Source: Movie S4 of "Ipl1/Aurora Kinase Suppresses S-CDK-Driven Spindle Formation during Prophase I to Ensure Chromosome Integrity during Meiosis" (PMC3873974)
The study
The authors deplete or inhibit the Aurora kinase Ipl1 in meiotic budding yeast (SK1 strains) and ask how spindle behaviour is coordinated with chromosome changes, DNA repair and cell cycle progression, and what cyclin-CDK and Cdc5 polo kinase contribute.

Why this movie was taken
It shows live ndt80Δ ipl1-md cells. ndt80Δ arrests cells in meiotic prophase I; ipl1-md means Ipl1 is depleted in meiosis. Movie S3 is the ndt80Δ control. Tub1-GFP reports tubulin and H2B-mCherry reports chromatin (nuclei). Many cells are filmed at 30°C in a microfluidics chamber; images are maximum intensity projections. The panels are unlabelled: from their appearance, top left is H2B-mCherry, top right is Tub1-GFP, bottom left is empty, and bottom right is the merge (tubulin green, chromatin magenta). Scale bar 5 µm. There are 19 frames; the related figure describes four hours of imaging, but the frame interval is not given and no clock is printed.

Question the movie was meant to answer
In cells held in prophase I and depleted of Ipl1, what form does the tubulin take, and how do tubulin and chromatin behave over time?

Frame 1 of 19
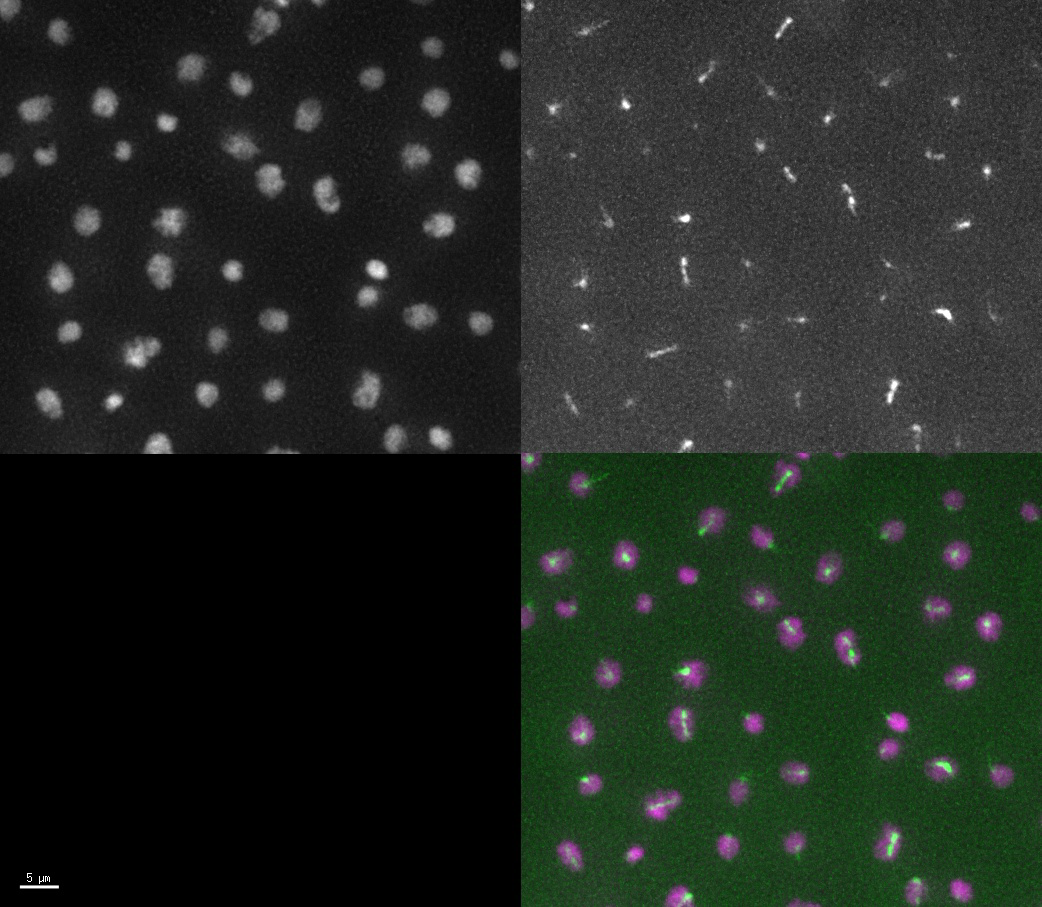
These are diploid budding yeast in meiosis, whose microtubules all grow from spindle pole bodies embedded in a nuclear envelope that never breaks down. In normal prophase I, the duplicated poles stay side by side while homologs pair and recombine, so tubulin forms a single focus with a few cytoplasmic microtubules. Ndt80 then switches on the genes for exit, including the polo kinase Cdc5 and B-type cyclins, and the poles separate to build a spindle. Without Ndt80, these cells should stay before that step. The experiment asks whether Ipl1 helps hold the poles together during the arrest.

The population is already mixed. Many nuclei have one Tub1-GFP focus, some with a faint fibre reaching beyond the chromatin, as expected of unseparated poles. Roughly a dozen instead carry a bar about 2–4 µm long lying across the chromatin, often brighter at its ends, which suggests short bipolar spindles despite the arrest. H2B-mCherry nevertheless shows mostly single masses, several of them large, lumpy or lobed, so no clear division of chromatin accompanies these bars. The small, compact, bright nuclei, most with little tubulin signal, probably belong to cells that never entered meiosis. One frame cannot show whether the bars are stable or transient.

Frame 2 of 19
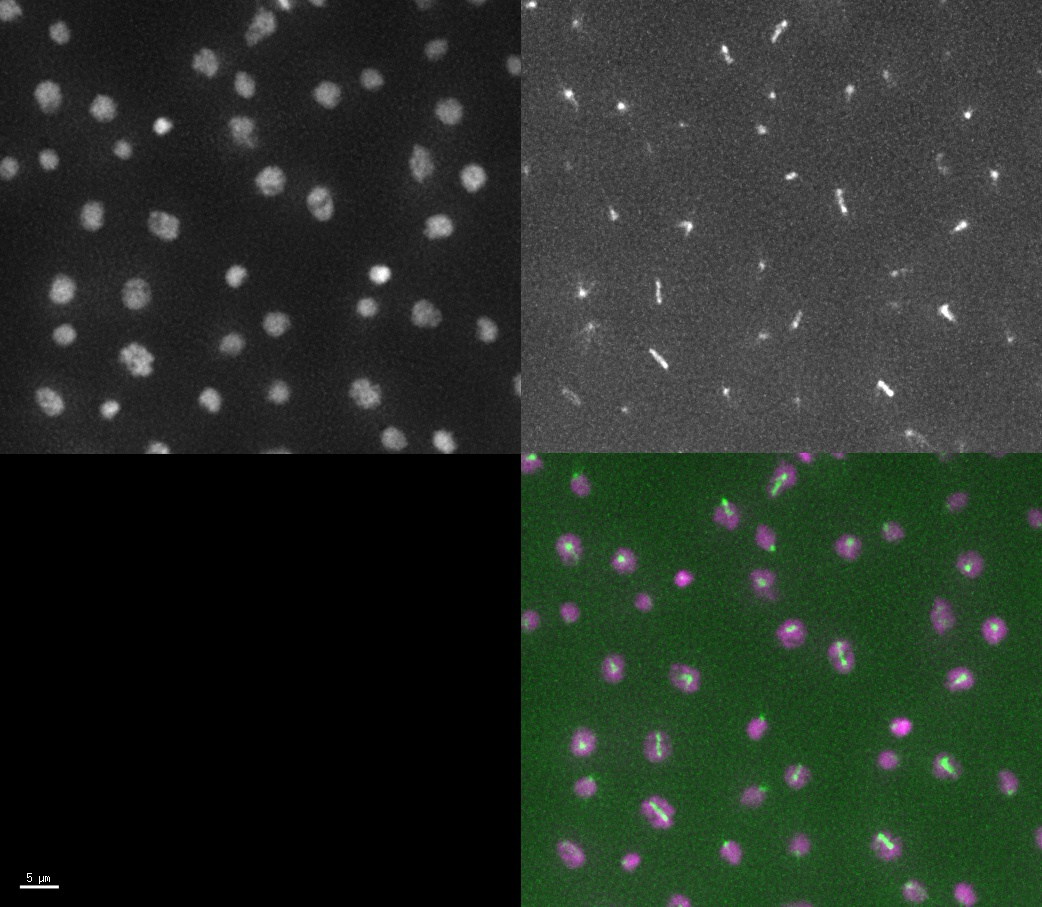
The bipolar spindles persist in most cells that had them, so they are not momentary flickers, yet none drives an anaphase. Several Tub1-GFP bars span their nuclei again at about 2–4 µm, with no clear elongation. They do reorient: in the cell whose chromatin was bilobed, the bar has swung to a new angle and looks shorter and brighter, although tilt in the projection could account for some of the shortening.

That cell's H2B-mCherry has returned to a single lumpy mass, and another elongated, lobed nucleus has rounded up. The lobes were therefore reversible deformations rather than the start of segregation. Spindle forces may contribute, but in other work actin-driven, telomere-led chromosome movements also deform and turn prophase nuclei.

Elsewhere, many cells keep single foci. One cell that had a focus with a trailing fibre now shows a short bar, possibly newly separated poles, while another cell's bar has become faint and curved, so the arrays are not all equally stable.

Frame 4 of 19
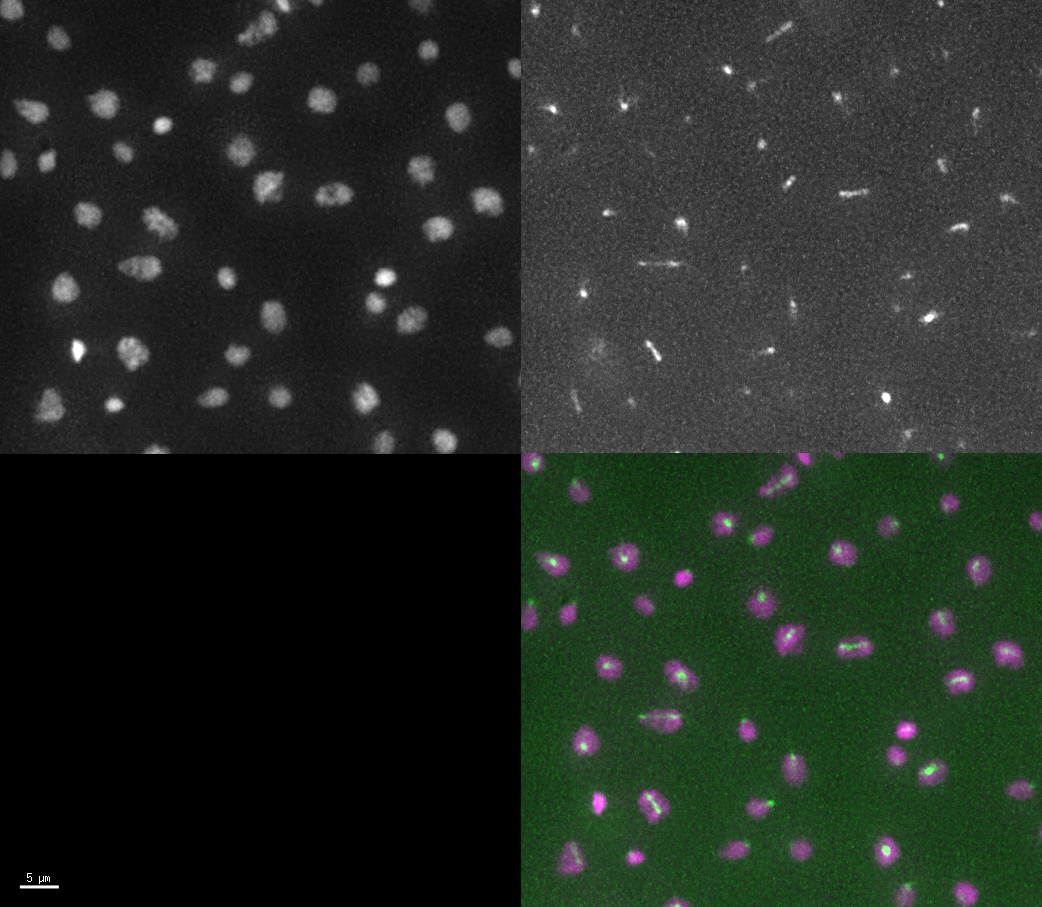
The metaphase-like spindles are changing length and shape in both directions, yet still not completing a division. In one cell, the bar near 3 µm in the previous frame first turned and then stretched to nearly 6 µm, thin and faint in the middle; its chromatin is drawn into a taper toward one pole. Two other cells have chromatin elongated along their bars. The poles are probably pushed apart by sliding of overlapping microtubules, deforming the intact nucleus, which strengthens the case that spindle force shapes some of the lobes.

Other cells go the opposite way. One with a long bar and two-lobed chromatin in between now has a bright focus on a single mass, and another bar also became a focus. Spindle collapse would explain this, but an end-on spindle would look the same in projection. No nucleus visibly splits.

Separately, one nucleus became small and intensely H2B-bright as its tubulin turned diffuse, probably a dying cell.

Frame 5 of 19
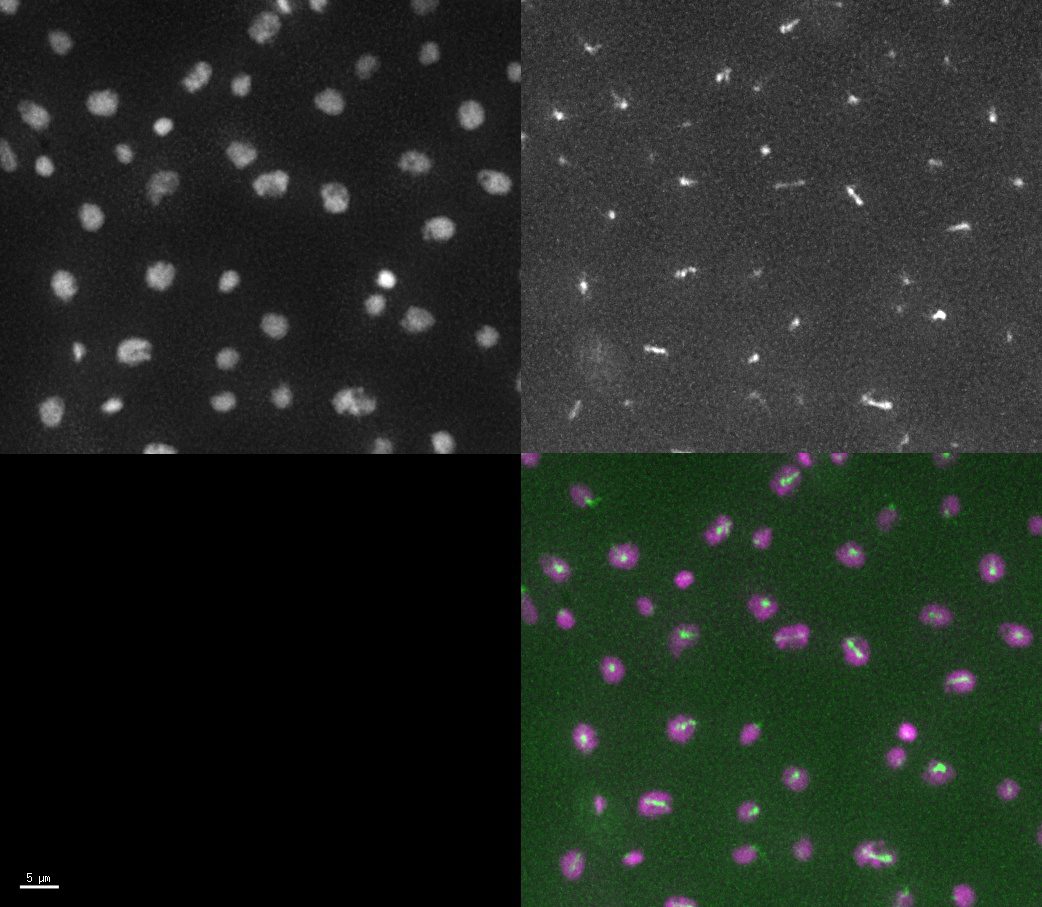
The spindles shorten as readily as they lengthen, so pole separation in these arrested cells is reversible. The cell whose spindle had reached nearly 6 µm now holds a short, beaded Tub1-GFP array of about 2.5 µm, and its tapered chromatin has rounded into a single mass. Two other cells with elongated nuclei also have shorter bars and rounder chromatin. The opposite happens in a neighbour: its spindle lengthens from about 2 to 4 µm, becomes thin and faint, and its chromatin stretches along it. This pairing strengthens the idea that the spindle deforms the nucleus, which recoils when it shortens.

The bright focus I discussed as a possible collapse is a roughly 4 µm bar again, so it was either an end-on spindle or a brief collapse. Another bar keeps its length, near 3 µm, but rotates. Probably outward sliding is not locked in by the anaphase programme, and no chromatin mass separates.

The presumed dying nucleus has shrunk and lost H2B-mCherry signal, with tubulin still diffuse, which supports death.

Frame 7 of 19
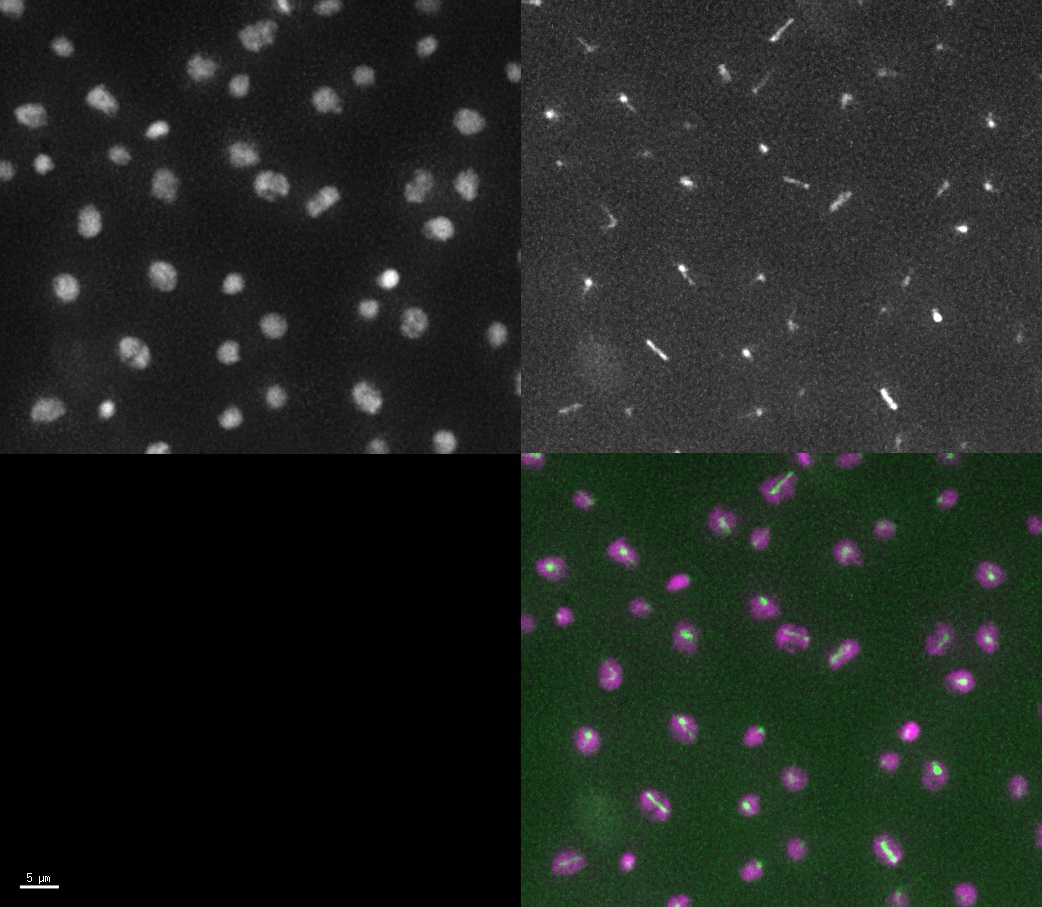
The spindles keep cycling between stretched and compact states, and one cell now seems to repeat the cycle. Its short, beaded array thinned to about 5 µm with the chromatin drawn out along it, and is now a bright focus with a trailing fibre beneath rounder chromatin. This argues that outward sliding builds up and then fails, probably because the arrested cell lacks anaphase machinery to stabilise the long form.

Cells are not synchronised. One spindle shortened from about 3 µm to a compact focus, although end-on tilt remains possible, while another bent and shortened, then straightened to nearly 4 µm. The cell with the most rod-like nucleus has its bar along the rod, again consistent with spindle-driven deformation. One cell with a single focus carries a faint, curved fibre, as it did at the start; cytoplasmic microtubules swinging from unseparated poles explain this more simply than new pole separation.

No chromatin mass divides. The presumed dying nucleus has lost its H2B-mCherry signal, leaving diffuse tubulin, which further supports death.

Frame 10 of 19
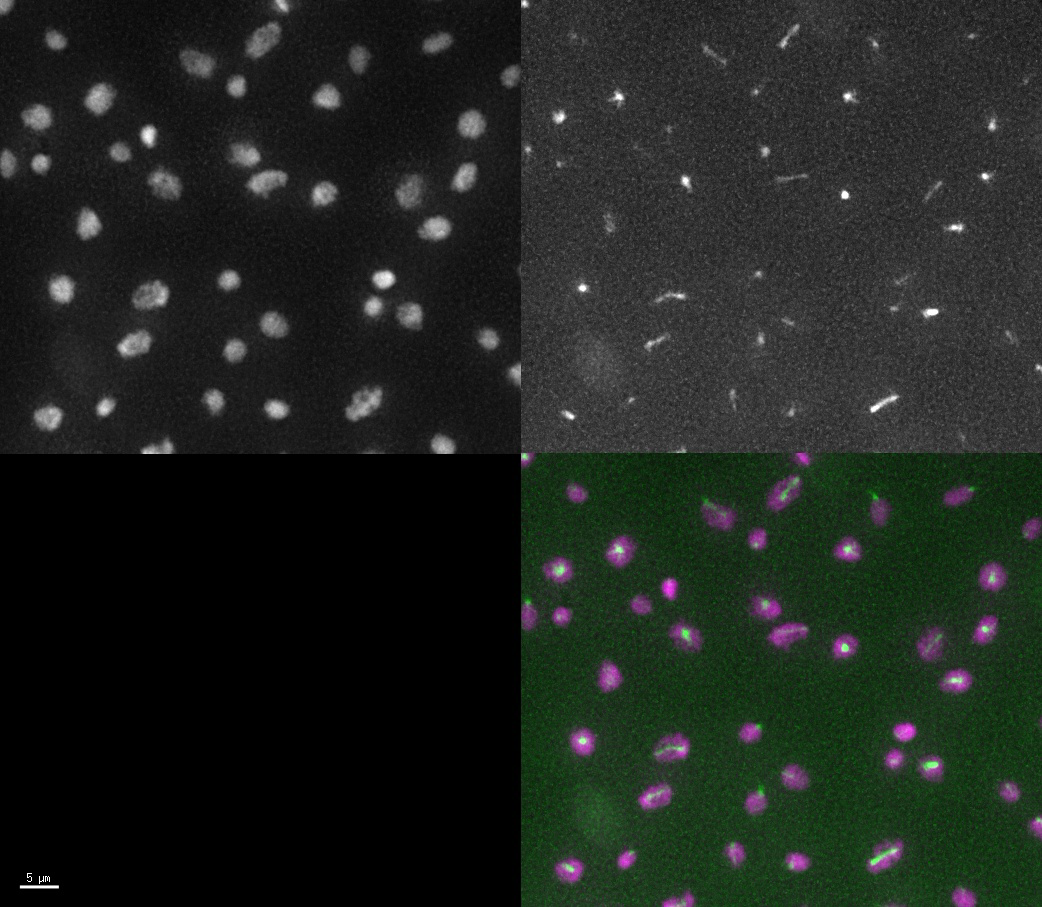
The arrested spindles keep extending and collapsing, and collapse now looks like a real structural change rather than only tilt. In the cell with the most rod-like nucleus, the bar lengthened from about 3.5 to 4 µm, became a shorter array with its tubulin bunched toward one end, then became one compact focus as the H2B-mCherry rounded up. That lopsided intermediate suggests the poles came back together, probably as weak microtubule overlaps gave way.

The reverse also occurs. The cell with the thickest bar shortened to a focus over round chromatin, then re-extended to about 4 µm within one frame interval, stretching its chromatin into a lumpy oblong. A cell that had a focus with a trailing fibre rebuilt a 4 µm array that is now bent.

Not every deformation needs a spindle: one nucleus with only a single focus briefly extended a chromatin protrusion, as expected of actin-driven telomere pulling. No chromatin mass has divided, so repeated pole separation still does not lead to segregation.

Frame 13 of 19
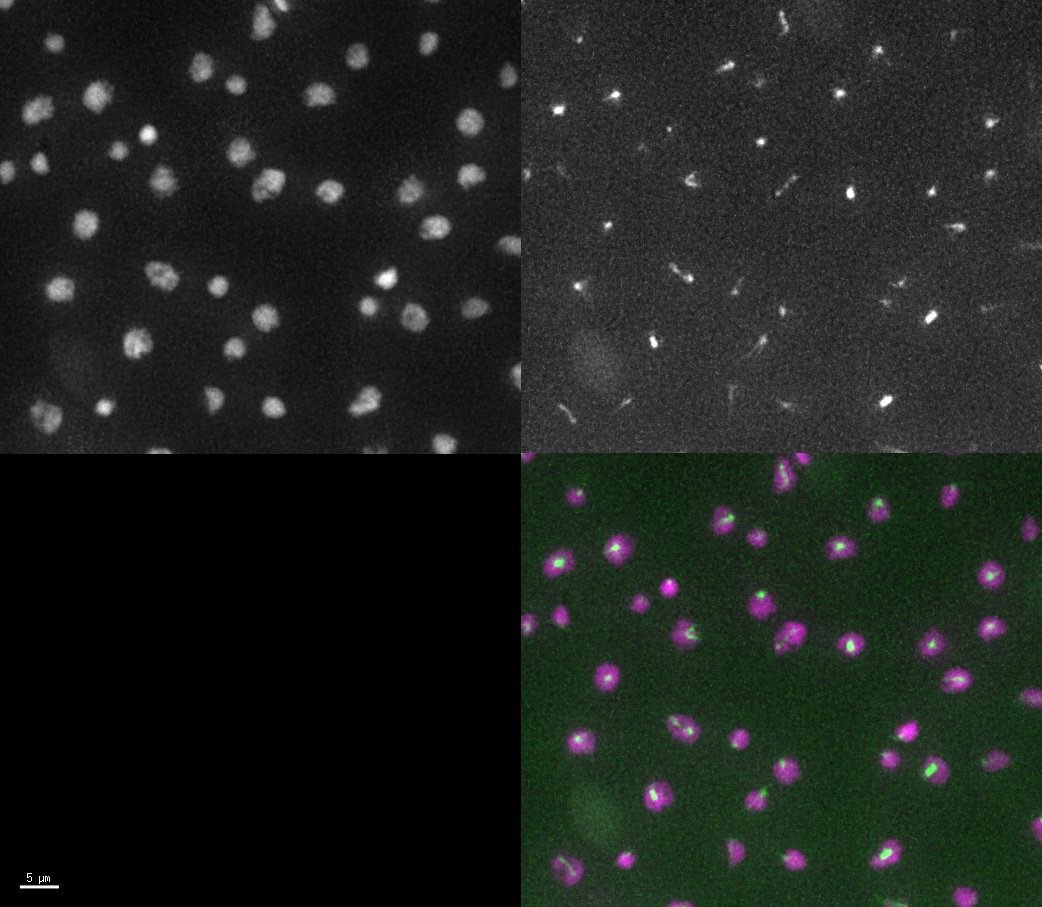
Spindles across the population lengthen, shorten and lengthen again without committing to anaphase, and a collapsed spindle can stay collapsed. In the cell whose rod-like nucleus rounded up, the tubulin has remained one bright, compact focus over round chromatin for four consecutive frames, while other spindles turned or changed length. A tilted spindle would probably have swung back into view, so this looks like a compact state that lasts.

Shortening also occurs in several other cells. The thickest bar holds near 3.5–4 µm, then drops to about 2 µm in the last interval, and its total Tub1-GFP signal falls by roughly a quarter, from polymer loss or tilt. A thinner spindle of about 3 µm condenses to about 1.5 µm with no loss of total signal, so its microtubules probably bunch as the poles draw together. A faint spindle in another cell ends as a single focus beneath more compact chromatin.

One compact array goes the other way, extending to about 3 µm and staying long for several frames. A different cell with a persistently short, thick bar mainly rotates, so not every spindle cycles at the same rate.

In the cell with a thin spindle of about 4 µm, the bar swings round while its H2B-mCherry becomes notched, then unequally lobed. The lobes remain joined, consistent with deformation inside an intact nucleus rather than segregation.

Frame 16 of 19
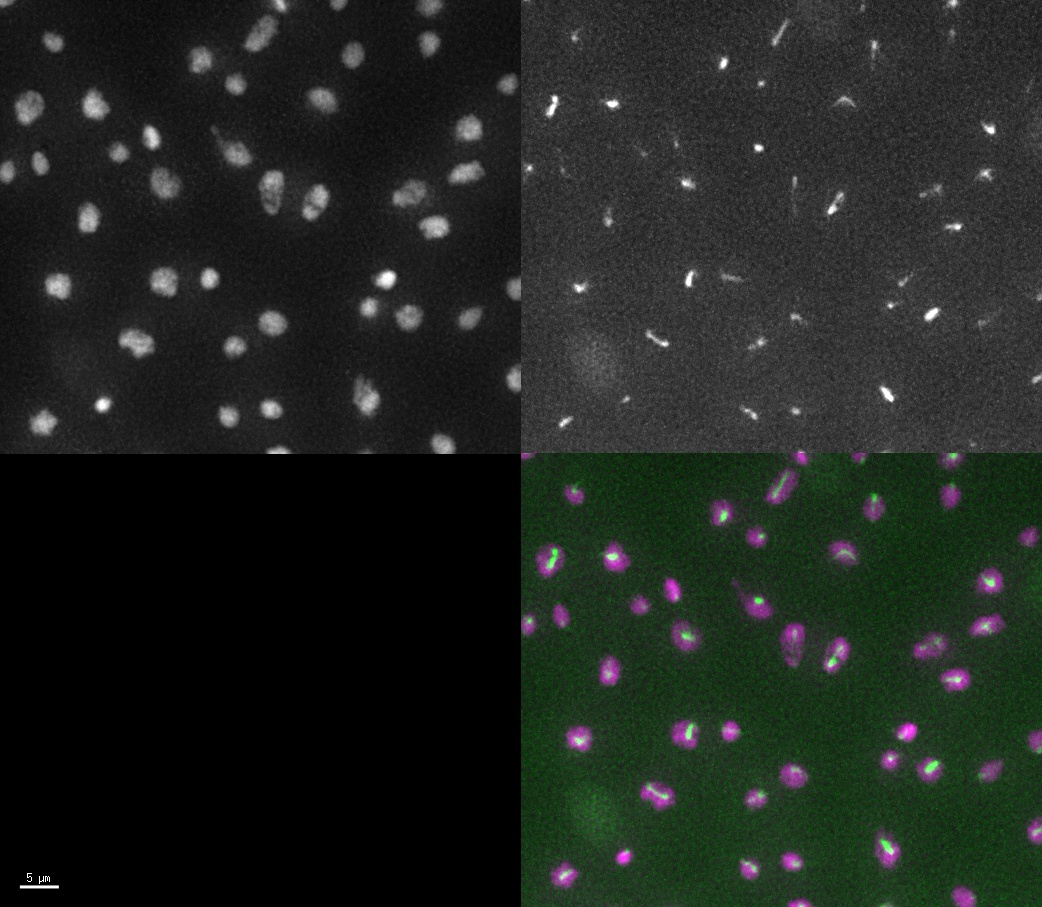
The arrested spindles re-extend after collapsing, and a cell that had not yet separated its poles now does so. That cell held one compact Tub1-GFP focus in every earlier frame; the focus now opens into a thick, tapered array and then a bar of about 2.5–3 µm lying across the chromatin. Its tubulin signal had been building up first. Pole separation is therefore still beginning in new cells during the arrest and was not a single early event.

The long-collapsed focus springs to about 4 µm within one frame interval, and its rounded chromatin becomes bilobed along it. Another contracted array returns to about 3 µm or more, while a third stretches to about 4 µm, collapses to a focus as its nucleus rounds, then begins lengthening again. Re-extension implies that the collapsed poles still keep enough microtubules and motors, probably kinesin-5, to push apart again.

Other cells shorten meanwhile: a beaded spindle swings round at about 4 µm, then contracts to a thick bar near 2 µm. The thin spindle stays long, reaching about 5 µm, yet its chromatin lobes remain connected.

One nucleus curls and then extends a thin chromatin tail while its Tub1-GFP stays a single focus. This supports a second, spindle-independent force, probably actin-driven telomere pulling, which deforms the nuclear envelope in other work on yeast prophase (PMC8656277). Chromatin is strongly deformed but still not segregated.

